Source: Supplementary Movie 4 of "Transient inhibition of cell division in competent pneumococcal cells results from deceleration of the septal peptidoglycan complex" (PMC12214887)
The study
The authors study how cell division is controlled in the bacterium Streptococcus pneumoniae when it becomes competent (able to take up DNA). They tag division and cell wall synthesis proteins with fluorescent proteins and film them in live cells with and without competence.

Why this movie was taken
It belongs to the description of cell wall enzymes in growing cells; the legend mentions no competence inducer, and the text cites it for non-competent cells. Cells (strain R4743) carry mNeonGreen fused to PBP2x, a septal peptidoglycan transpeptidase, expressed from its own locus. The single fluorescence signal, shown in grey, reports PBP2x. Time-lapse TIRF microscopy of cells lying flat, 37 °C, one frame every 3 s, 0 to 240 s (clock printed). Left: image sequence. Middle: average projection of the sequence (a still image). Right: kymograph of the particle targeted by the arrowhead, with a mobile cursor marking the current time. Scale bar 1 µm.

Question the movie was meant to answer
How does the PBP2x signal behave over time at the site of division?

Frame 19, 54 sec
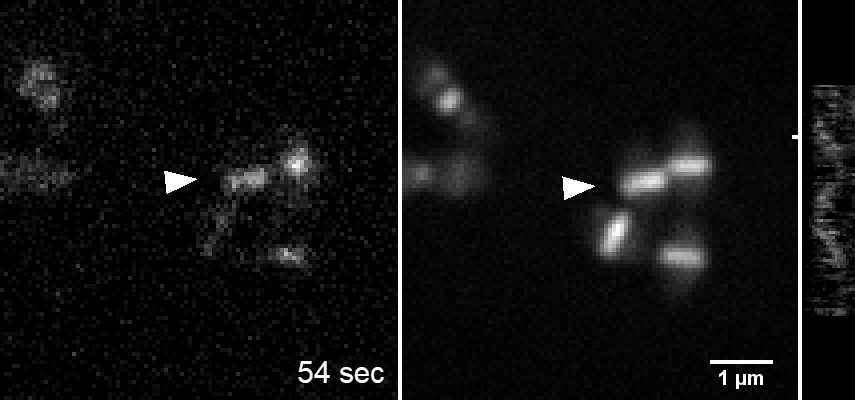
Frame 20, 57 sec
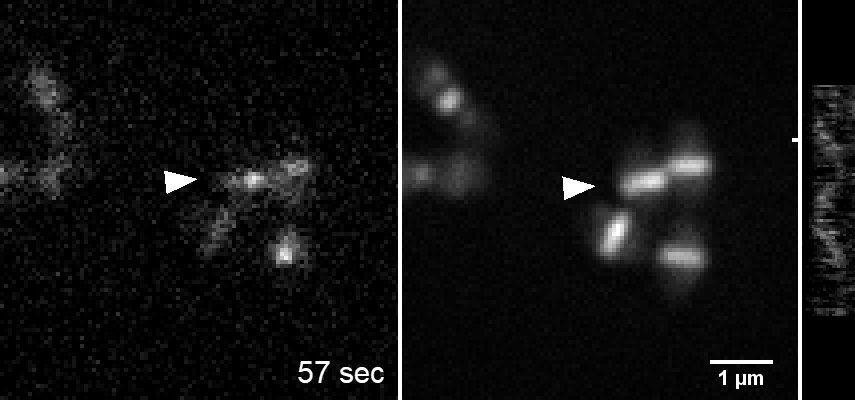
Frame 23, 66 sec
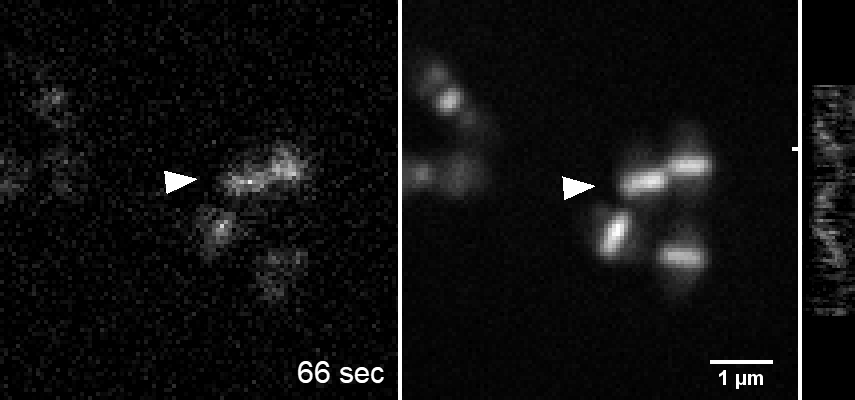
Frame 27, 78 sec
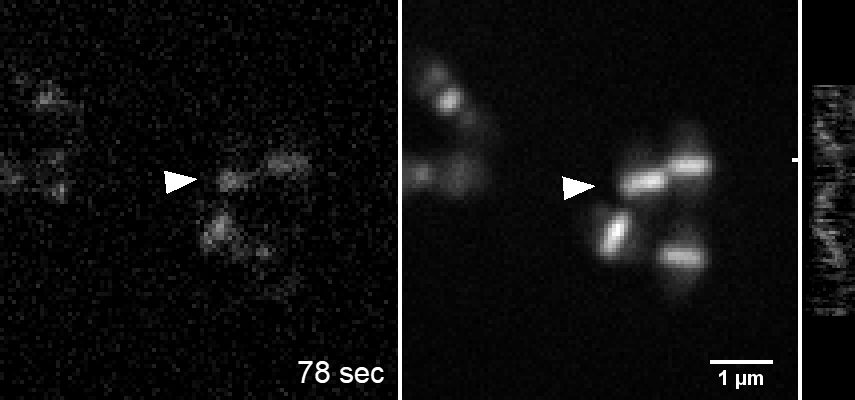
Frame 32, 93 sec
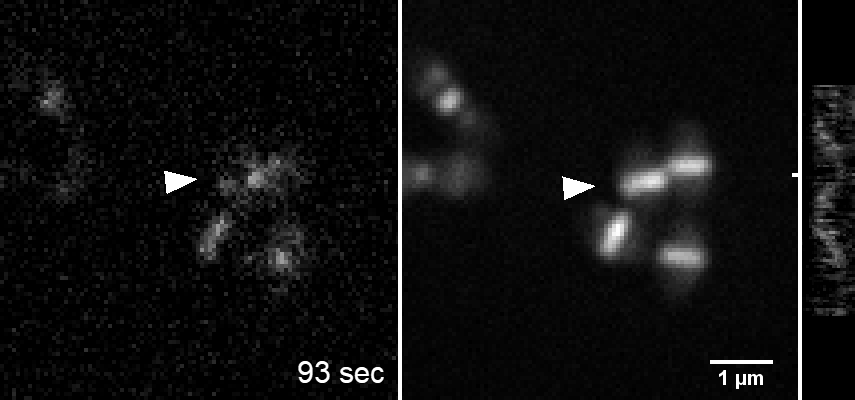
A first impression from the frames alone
The alternating runs may be one PBP2x cluster circling a partly closed ring, not reversing. Seen: PBP2x weight moves toward the arrowed septum at about 54-90 s, back at 96-117 s, lingers near the far end until about 150 s, then moves toward the arrowed septum again at 156-174 s. The span is about 350-400 nm each time, shorter than the blurred band in the time average. The notes read this as bidirectional travel. Inference: if the illumination reaches both walls of a narrow, closing ring, one cluster orbiting in one direction would look like a back-and-forth track with lingering at the ends. A ring about 0.4 µm across has a circumference near 1.2 µm. One out-and-back trip in about 63 s then gives roughly 20 nm/s, close to the published PBP2x mean quoted in the notes. This would remove the need for reversals and make projected speeds of 10-17 nm/s underestimates. The long rest at the far end and the unequal leg speeds need an added pause or a second cluster.

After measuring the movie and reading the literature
Zigzagging enzyme patch; circling not supported, not excluded
At one division site a patch of the wall-building enzyme PBP2x sweeps back and forth, as the authors already drew in their supplement; its single returning sweep is about as bright as the outgoing ones, which argues against, but does not exclude, one patch circling to the dim far side of the ring.

PBP2x helps build the wall that closes a dividing cell. In a flat-lying cell the septal ring is seen edge-on, so a cluster circling it could look like one shuttling back and forth. Upright PBP2x cells would settle this, but none are provided, and the illumination depth is not stated.

The track is real at 1 of 4 septa. It is the right-hand one, not the arrowed one, and the printed kymograph is mirrored. The signal moves toward the arrowed septum until about 90 s, back by about 120 s, rests at the far end, then moves toward it again at 156-174 s. A moving spot clearly beats shuffled controls here; the lower-right septum is only marginally above its own.

The orbit reading is not supported, though not excluded. The proposed 63 s circuit omits the rest; the cycle is about 95 s. A ring of about 0.5 µm, if evenly lit, would then give 15-18 nm/s, so speed does not refute it. The path shape cannot decide either: simulated orbits and rest-then-reverse tracks look alike at this noise.

Brightness is the better test. With the diffuse band separated, the single return leg is 0.74-0.98 as bright as the toward legs on three tracks, with intervals from 0.33 to 1.45. A far wall should be below 0.1 at usual TIRF depth and 0.2-0.4 at 300-500 nm (calculated). Injected dim legs were recovered as dim, so the test could have seen one. Against this, the orbit's own track gives about 0.64, and on the legs drawn in the paper a leg at 0.6 of full brightness remains compatible. An earlier sharpness comparison measured mostly the band and is dropped.

DivIB in one other cell supports near-wall motion: 2 of 3 sweeps end with no return, and the third turns back at matched brightness. The upright ComM cell showed no clear reversal. These are other proteins.

I judge two-way motion on the near wall about 75% likely, with one reversing cluster and several clusters passing in turn not separable. Both are known: whole-ring tracking in B. subtilis shows 29% of PBP2B runs ending in a direction change, and crossing tracks; S. pneumoniae PBP2x moves in either direction. The mechanism here is untested.

The paper already plots this septum and its three legs in Supplementary Fig. 8. What remains is a caution for this movie: its arrowhead and kymograph refer to different septa, and its turn cannot be read as a proven reversal.

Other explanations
1. One cluster orbiting one way, both walls visible (the reader's idea): about 12%. For: sinusoid BIC 533 against 603 for a triangle; even illumination fits a ring of 460-530 nm, so 1.4-1.7 um in 95 s is 15-18 nm/s, within 1 SD of 19.8±6.2; return ratio as low as ~0.64 on the orbit's own track. Against: band-separated ratio 0.74-0.98; ring 560-740 nm if depth is 200 nm; DivIB sweeps without return. Kinematics cannot decide: three legs with rest fit better (BIC 456), and simulated orbits and simulated rest-then-reverse tracks both give the observed differences.
2. Orbit with a dark far wall: about 3% here, since the return is visible; possible for the first DivIB sweeps.
3. Flicker of immobile patches: about 8%. Against: block shuffles, though only 25 were run.
4. Bleed from the arrowed septum, drift or focus: about 2%. Bleed may exaggerate the near end. Focus drift was not measured separately from bleaching.

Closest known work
Nearest: PMC12214887 (source, passages and figures opened): same septum and zigzag plotted. New here is only the test of the orbit reading, which came out unfavourable to it.
PMC10994842 (opened, passages): B. subtilis PBP2B on whole rings; 29±3% of processive runs end in a direction change, crossing tracks seen. Settles that septal synthases can reverse, in another species.
PMC6386697 (opened, passages): S. pneumoniae PBP2x:FtsW move in either direction; FtsZ ring 0.80 um. No PBP2x reversal statistics in passages read.
PMC11208587 (opened, passages): B. subtilis elongasome reverses and pauses; TIRF lights only part of the circumference, limiting tracks to ~500 nm.
PMC10994846 (opened, passages): S. aureus FtsW, PBP1, DivIB move directionally; no reversal passage turned up.

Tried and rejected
Withdrawn from my first draft: (a) the leg-aligned amplitudes 101, 87, 110 and widths as a brightness and focus test. They mostly measure the diffuse band: peak at track against centre is 117/106, 101/91, 116/88, so no claim on sharpness is kept. (b) "Models fixed in advance": the tracks were fitted to the same data. (c) "Other septa do not exceed their shuffles": lower-right is marginally above.
Sinusoid against triangle or rest-and-reverse: not discriminating. Ring size: depends on assumed depth. Upright ComM Movie 1: ring ~525 nm, one patch creeping one way (~6 nm/s by eye), no clear reversal; this goes slightly against reversal but is another protein in competent cells. FtsW Movie 5 too noisy.

